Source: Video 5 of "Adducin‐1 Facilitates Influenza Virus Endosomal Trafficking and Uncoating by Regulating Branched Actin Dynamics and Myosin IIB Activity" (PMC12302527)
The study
The authors knock out ADD1 with CRISPR/Cas9 in cultured PK-15 pig kidney cells and test what the protein does in influenza A virus infection, in the actin cytoskeleton and in vesicle transport inside cells.

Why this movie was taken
It is part of the description of endosomes in cells without virus. The cells stably express GFP-RAB7 (green), a marker of late endosomes. Top row: wild type (WT). Bottom row: ADD1 knockout (ADD1-KO). Left: overview with a white box. Right: enlargement of the boxed area (a, WT; b, ADD1-KO). Live fluorescence imaging, one image every 5 s for about 5 min (61 time points; the file holds more frames than that, so some are repeats or in-betweens). The printed clock runs from 00:00:00 to 00:04:55 (h:min:s). Scale bars 10 µm, in the overviews. The paper says video frames were deconvolved.

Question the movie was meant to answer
How do RAB7-positive endosomes look and move over five minutes in WT and in ADD1-KO cells, and do the two differ?

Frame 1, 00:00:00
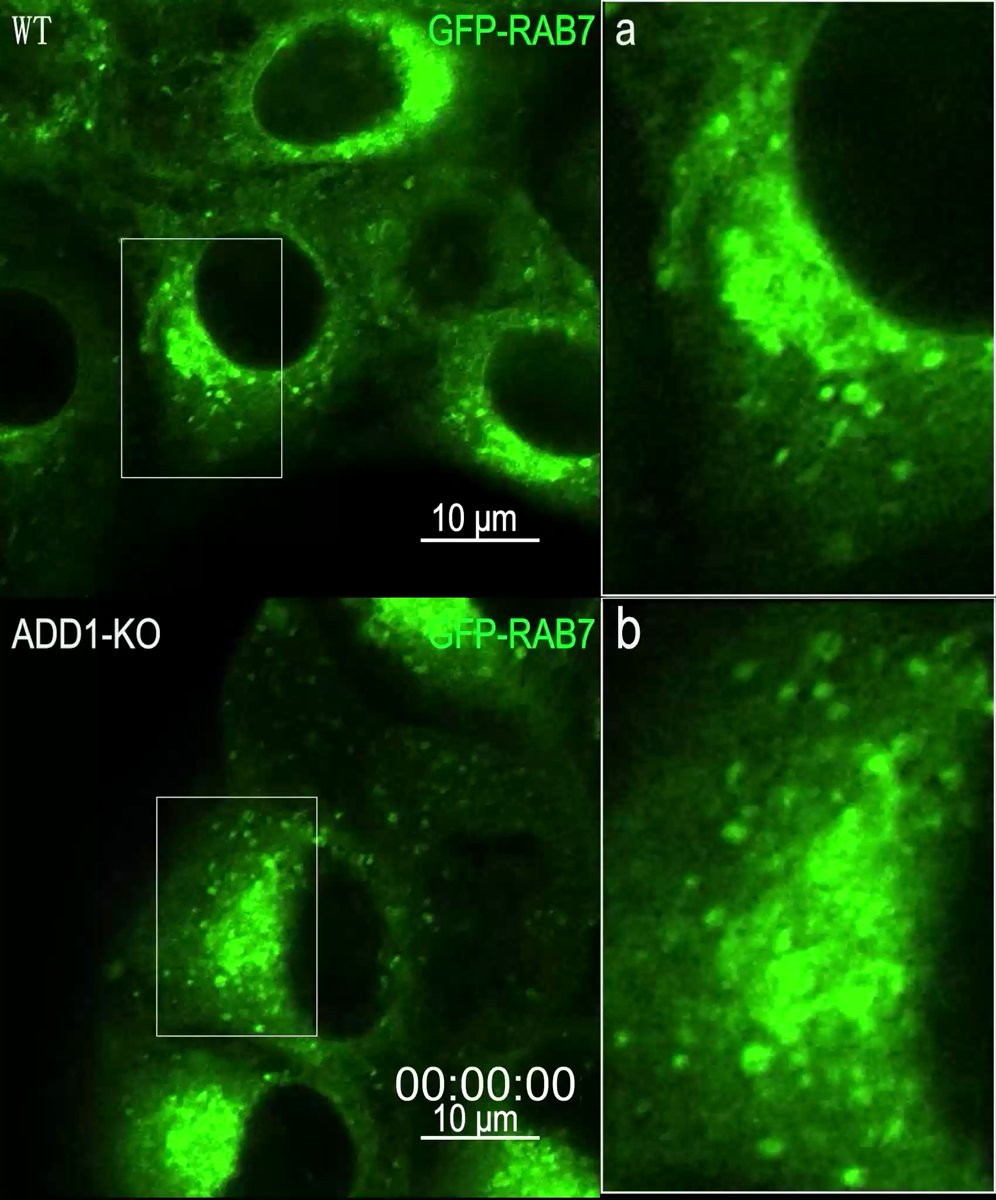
In these pig kidney cells the late endosomes sit mostly where microtubule transport would gather them, packed beside the nucleus. RAB7 is a small GTPase that, when GTP-bound, holds onto late endosomal and lysosomal membranes. From other work, it recruits dynein through RILP to carry them toward the microtubule-organizing centre and kinesin through FYCO1 to carry them outward (PMC6331085), so their position reflects a balance. Actin also acts on endosomes, helping tether them and pull membrane apart. Adducin-1 caps actin filament ends and links them to spectrin (PMC6879651), so its loss could alter that actin and, indirectly, endosome position or motion. Influenza virus normally fuses from acidic late endosomes, hence the interest, though no virus is present here.

In the boxed WT cell, GFP-RAB7 forms a dense crescent along one side of the dark, RAB7-free nucleus, with a few separate vesicles just beyond it. The boxed knockout cell has a broader juxtanuclear cluster with more separate vesicles around it, but the next knockout cell keeps a tight pool. Another knockout neighbour contains a RAB7-free bar about 8 µm long and under 2 µm thick, probably a metaphase plate seen edge-on, with small endosomes dispersed around it. That scatter probably reflects mitosis, so it shouldn't be credited to ADD1 loss. Some vesicles look ring-like, as expected for RAB7 on the limiting membrane. A still says nothing about motion, so any difference is provisional.

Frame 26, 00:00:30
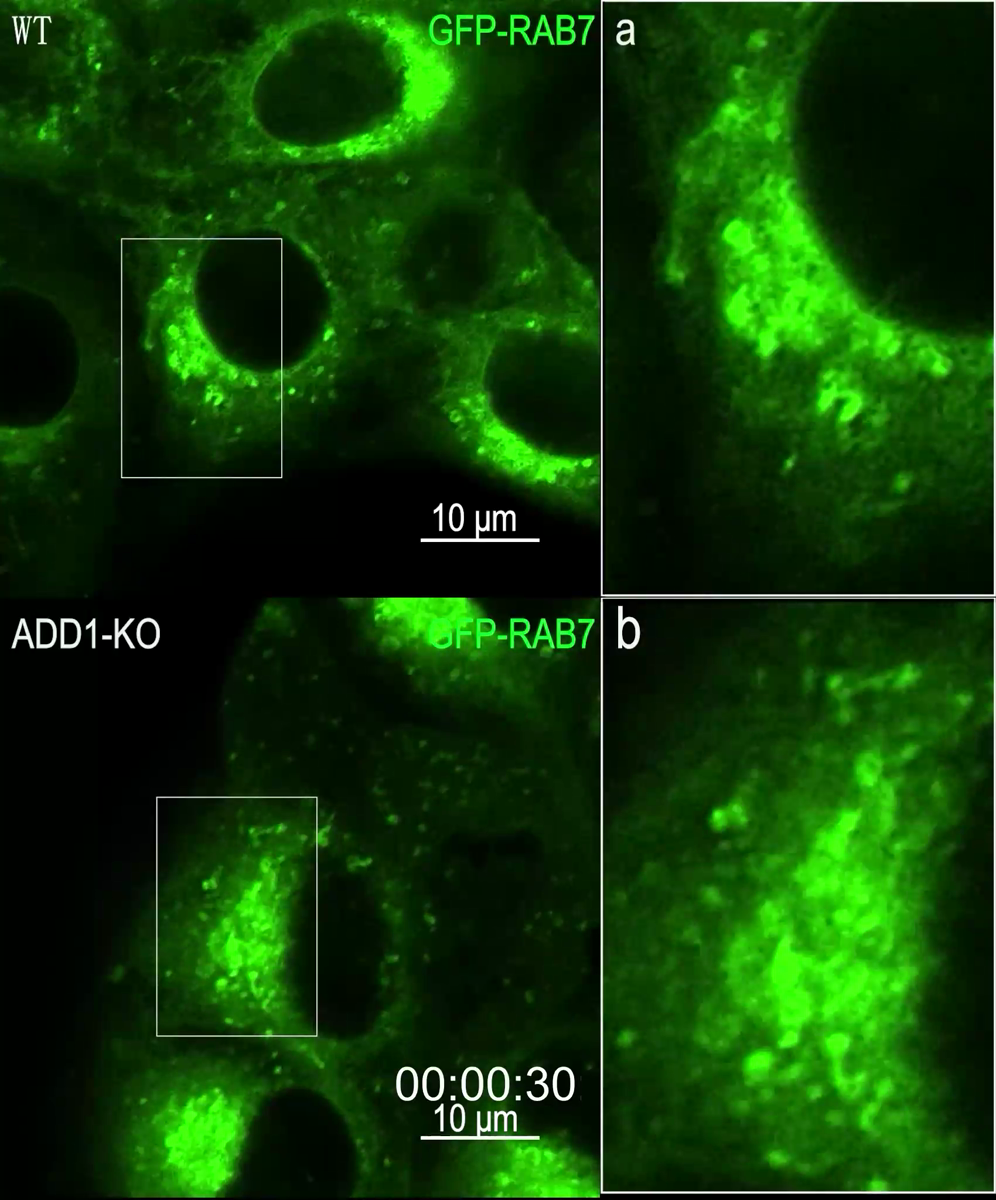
In both genotypes the late-endosome pool holds its place beside the nucleus while its members shift and change partners within seconds. This fits a steady balance of opposing motors, with local excursions rather than net transport.

In the WT cell, the few separate vesicles just beyond the crescent have regrouped into a hooked, ring-like chain by 30 s. In the knockout, a peripheral vesicle is joined by neighbours at about 9 s, looks elongated at 20 s, then becomes a lobed clump that stays put. Farther out, scattered vesicles give way to a row about 3 µm long, and a short curved, tubule-like profile appears at the cluster's lower edge.

The row probably follows a microtubule, while the clump suggests tethering; fusion can't be told from close contact at this resolution. Elongated shapes could be tubules drawn out by motors, or vesicles smeared by movement. WT also has a thin strand outside its crescent, so elongation isn't unique to ADD1 loss, and neither cell is clearly more mobile yet.

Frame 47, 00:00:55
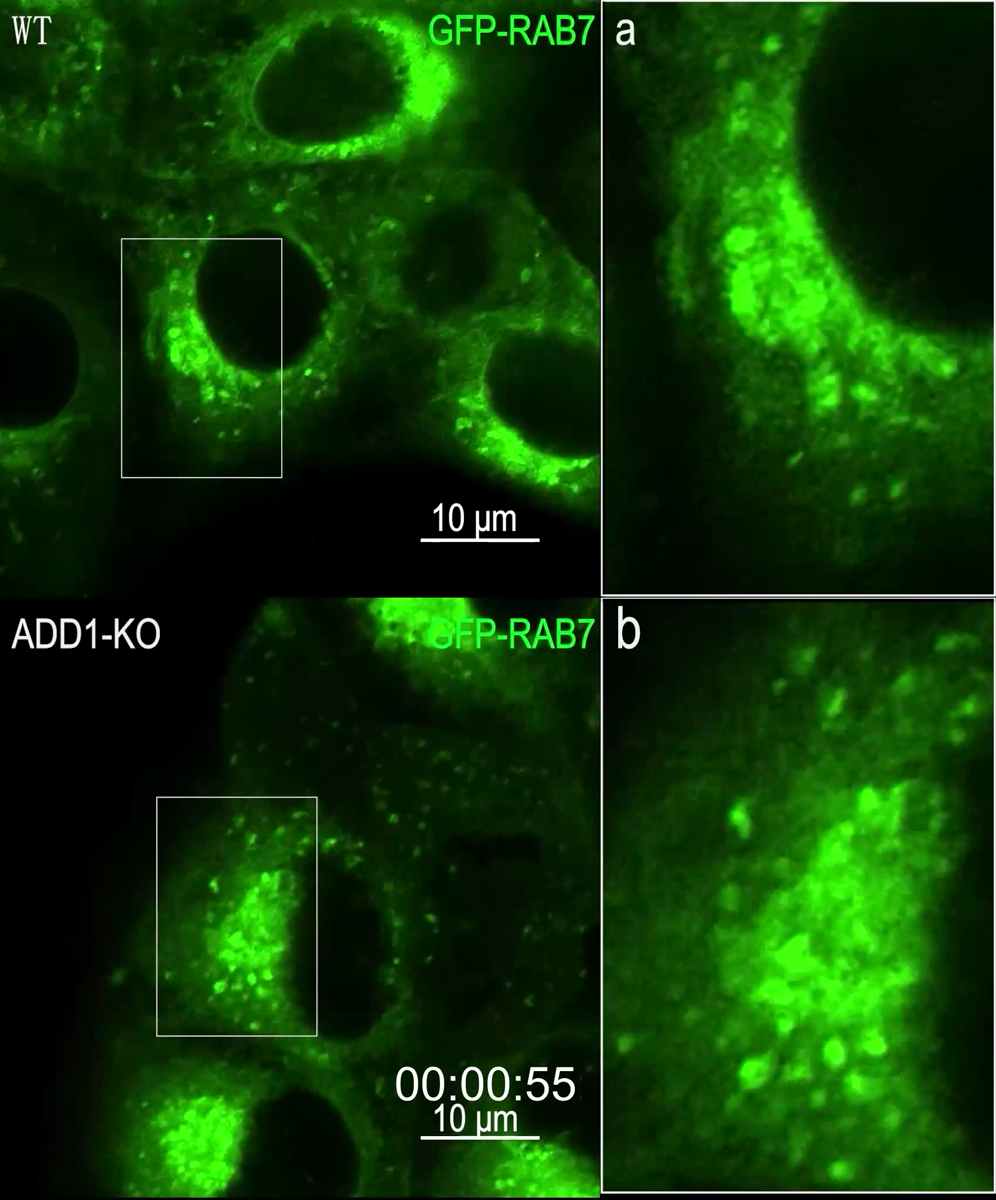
Late endosomes in both genotypes keep joining and parting on a scale of seconds, while the juxtanuclear pool holds its place. In the knockout, the lobed clump tightens by 43 s and then resolves into two bodies at 46 s. One stays at the site through 55 s; the other is probably the vesicle seen about 2 µm farther out at 50 s, a step of about 0.4 µm/s that microtubule motors could produce, and it is no longer recognizable by 55 s. This fits loosely tethered neighbours pulled apart, although fission of a briefly fused endosome would look the same.

The knockout's 3 µm row breaks up by 35 s. Two bright endosomes gather at one end of it, close into a body just over 1 µm long at 40 s and leave a single short rod by 46 s. Round vesicles replace the curved profile at the cluster's lower edge. Any tubule there was short-lived: it recoiled, broke up, moved out of focus or was only a chance alignment. WT endosomes behave similarly: the hooked chain opens and breaks into separate clumps, and the outer strand loses its distinct tip and fades. So joining and separation don't visibly require ADD1, and the knockout's looser layout remains the main difference.

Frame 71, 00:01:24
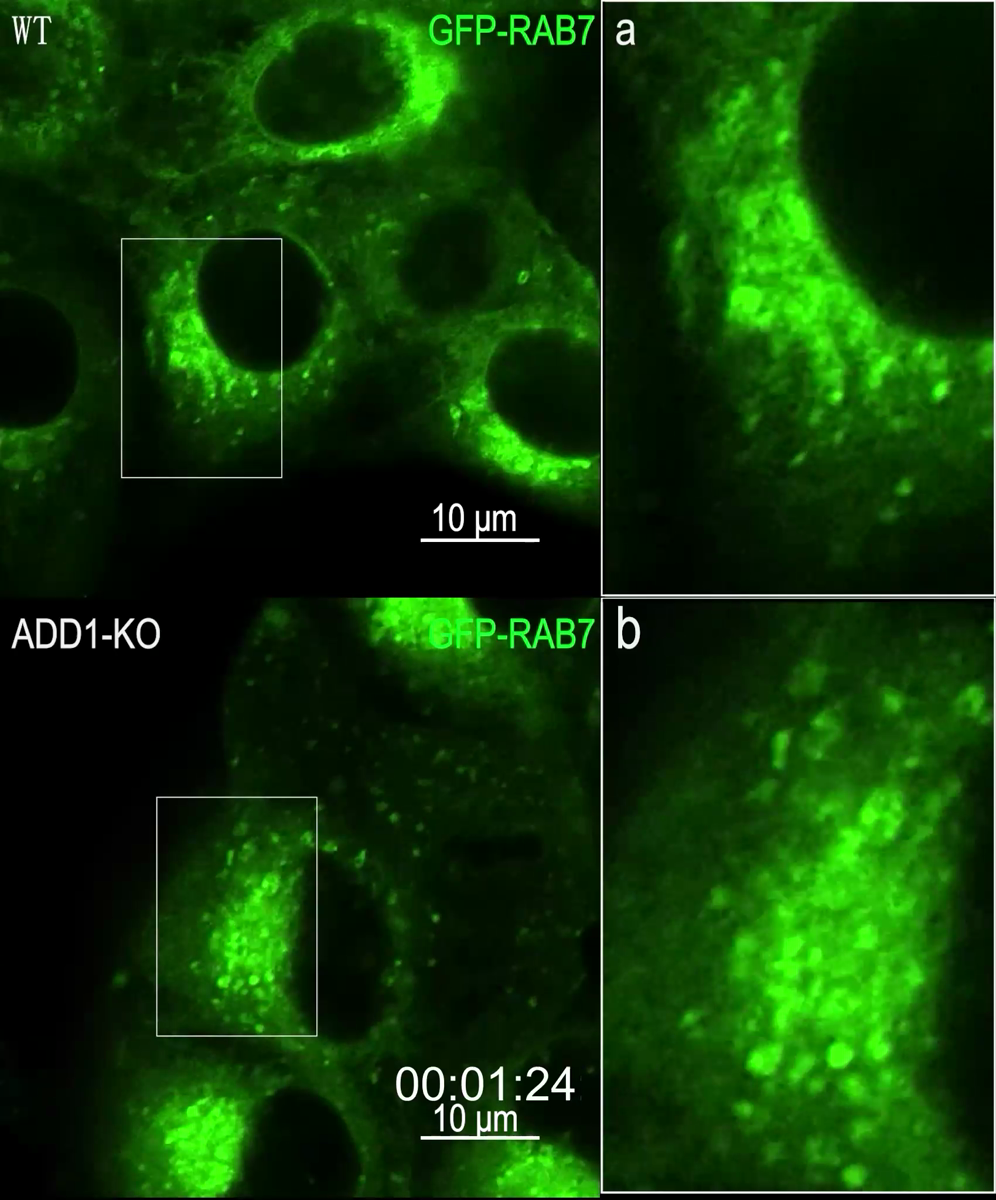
A late endosome that had been parked at the edge of the ADD1-knockout cluster now switches to directed travel, so these organelles alternate between holding and running. It stays at the old clump site until about 1:09, stretches by 1:14, then moves roughly 2.5-3 µm by 1:24. Its average of about 0.2 µm/s fits interrupted microtubule transport. It looks rod-like along its path, probably because motors pull it against drag or a tether, although blur could add to this. It runs around the cluster's flank rather than straight in or out, so the motor type can't be inferred.

Meanwhile the round vesicles at the cluster's lower edge barely shift, so ADD1 loss has neither mobilized nor immobilized the whole pool.

In WT, vesicles at the crescent's lower fringe also rearrange, ending more dispersed. The outer strand is visible again around 1:00-1:04 and leaves a short segment at 1:24, so its earlier fading was not permanent loss; it probably changed focus or refilled.

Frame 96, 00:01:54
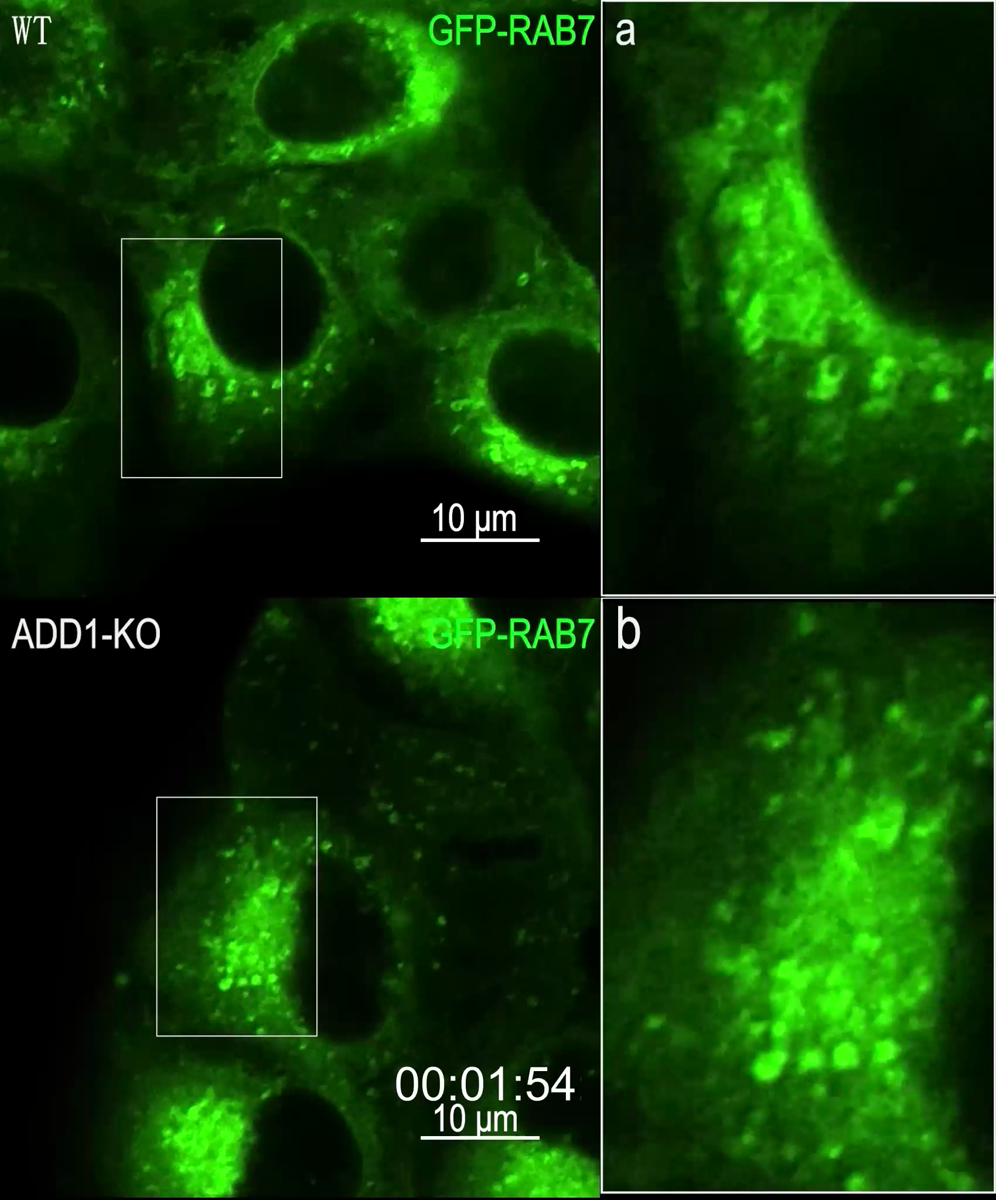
Late endosomes in both genotypes are mostly holding now, while contacts at the pool's edges are remade. The knockout's running endosome has parked: it turns obliquely by 1:28, then barely shifts through 1:54, though it becomes fainter and less regular. It stayed rod-like while nearly stationary, which weakens motion blur as the cause. A tethered, stretched endosome or two unresolved neighbours would fit better. In WT, a small rod below the crescent also holds its place until about 1:49, so a rod shape needs neither a run nor loss of ADD1.

At the knockout cluster's lower edge, the round endosomes remain anchored within a fraction of a micrometre. One is linked to a lobed chain reaching into the cluster from about 1:33 to 1:49, and a dimmer body between them becomes as distinct as the rest, making a clear row of four by 1:54.

In WT, the crescent's fine fringe gives way between 1:44 and 1:54 to a few ring-like endosomes, with a gap behind them. They may have been pulled outward, fused from smaller vesicles or come into focus. A vesicle pair farther out stays parked, so neither holding nor edge remodelling distinguishes the knockout.

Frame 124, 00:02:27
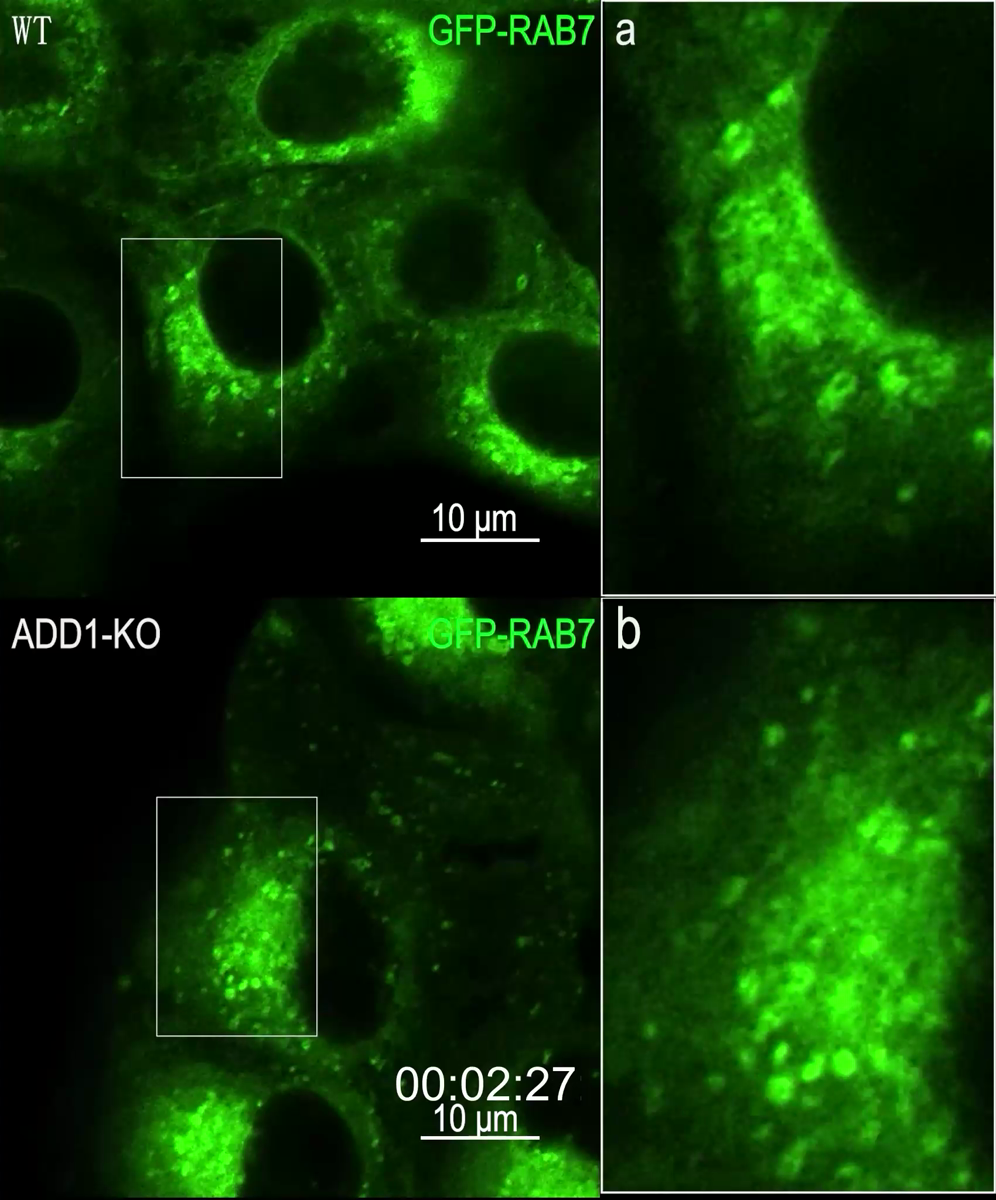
Late endosomes in both genotypes stay mostly anchored while their contacts and shapes change, which fits tethering with intermittent pulling. In the knockout, the oblique endosome beyond the cluster's far flank, probably the one that ran earlier, rounds up between 1:54 and 2:10 and then holds its place. A stretched membrane would relax this way once a motor or tether let go, but an unresolved neighbour leaving could look the same.

The row at the knockout cluster's lower edge is temporary too. Its innermost member becomes indistinct by 2:10, while the other three nearly touch, then look more separate by 2:27. They stay within about a micrometre of their sites, so this resembles repeated contact, with no clear sign of complete fusion.

In WT, the fringe endosomes lie against the crescent around 2:04-2:10, partly closing the earlier gap, then ring-like profiles stand apart again. Two more become distinct at its other end by 2:21, by moving out or coming into focus. The outer pair remains parked through 2:27, one member shifting by less than 0.3 µm while the other dims. Long holding and edge remodelling thus still occur with and without ADD1.

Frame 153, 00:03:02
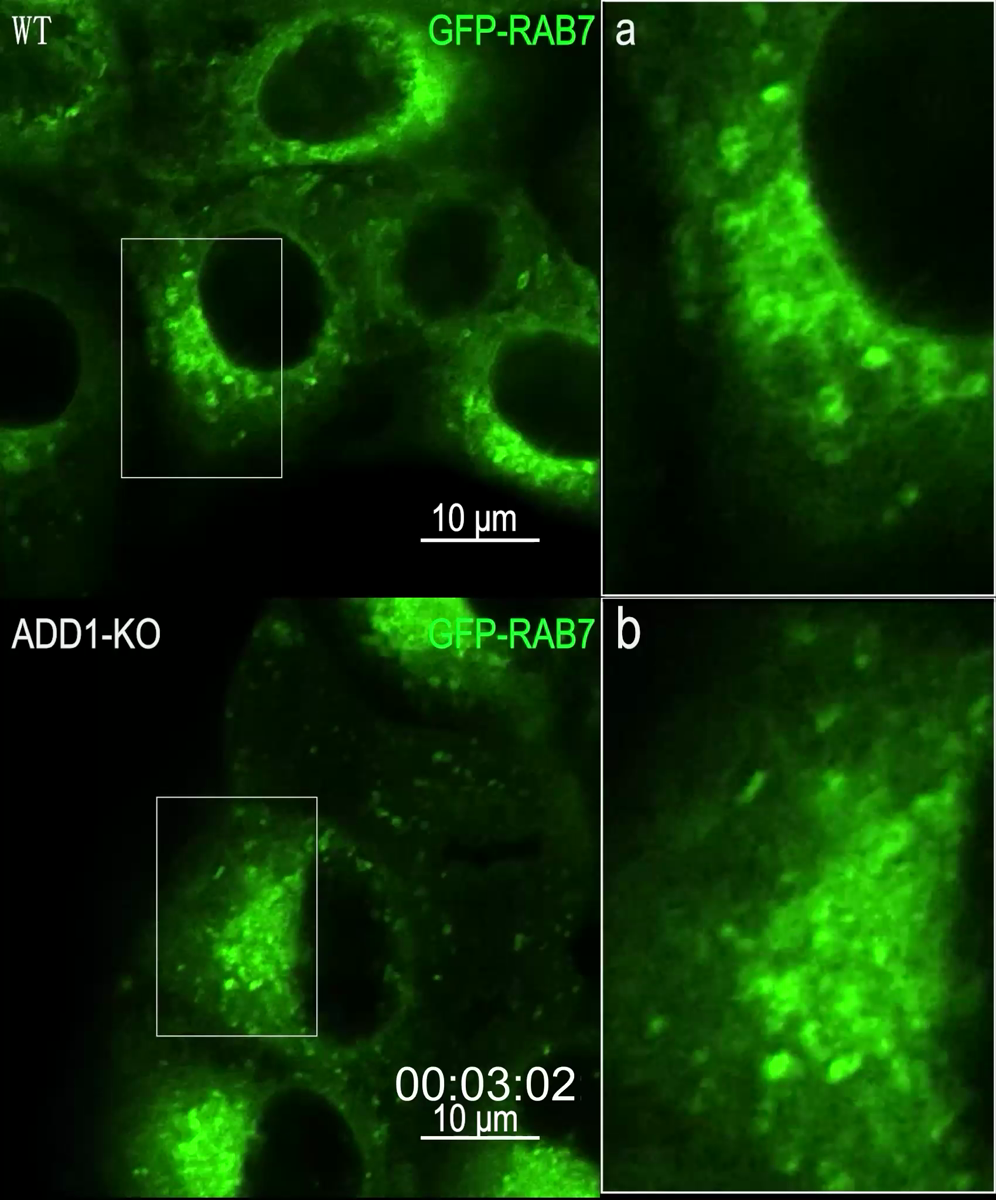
A peripheral late endosome in the ADD1-knockout cell switches from holding to moving, so ADD1 loss hasn't abolished this stop-and-go behaviour. The round endosome outside the cluster stays nearly fixed until about 2:50 and gains close neighbours by 2:56. By 3:02 a rod about 1 µm long lies some 1.5 µm away. If it is the same organelle, it has doubled back toward the place it left at about 1:10, at roughly 0.3 µm/s. From other work, endosomes move bidirectionally and in stop-and-go fashion as dynein and kinesin alternate (PMC9845747), and the rod shape again suggests pulling against drag or a tether. A neighbour moving into focus remains possible.

At the cluster's lower edge, the row shrinks to two clear bodies by 3:02, the inner one now oblique. Nearby ring-like endosomes at its opposite end form a curved profile at 2:50, then blend into the pool. Fusion, close packing or a focus change could explain either.

In WT, two endosomes at one end of the crescent stay parked, though one looks like an enlarged oval ring at 2:50-2:56. At the other end, fringe vesicles condense by 2:33 into a compact body that keeps its place to 3:02, beside a ring-like endosome that also holds. The outer endosome still moves less than 0.3 µm. Holding and remodelling thus occur in both.

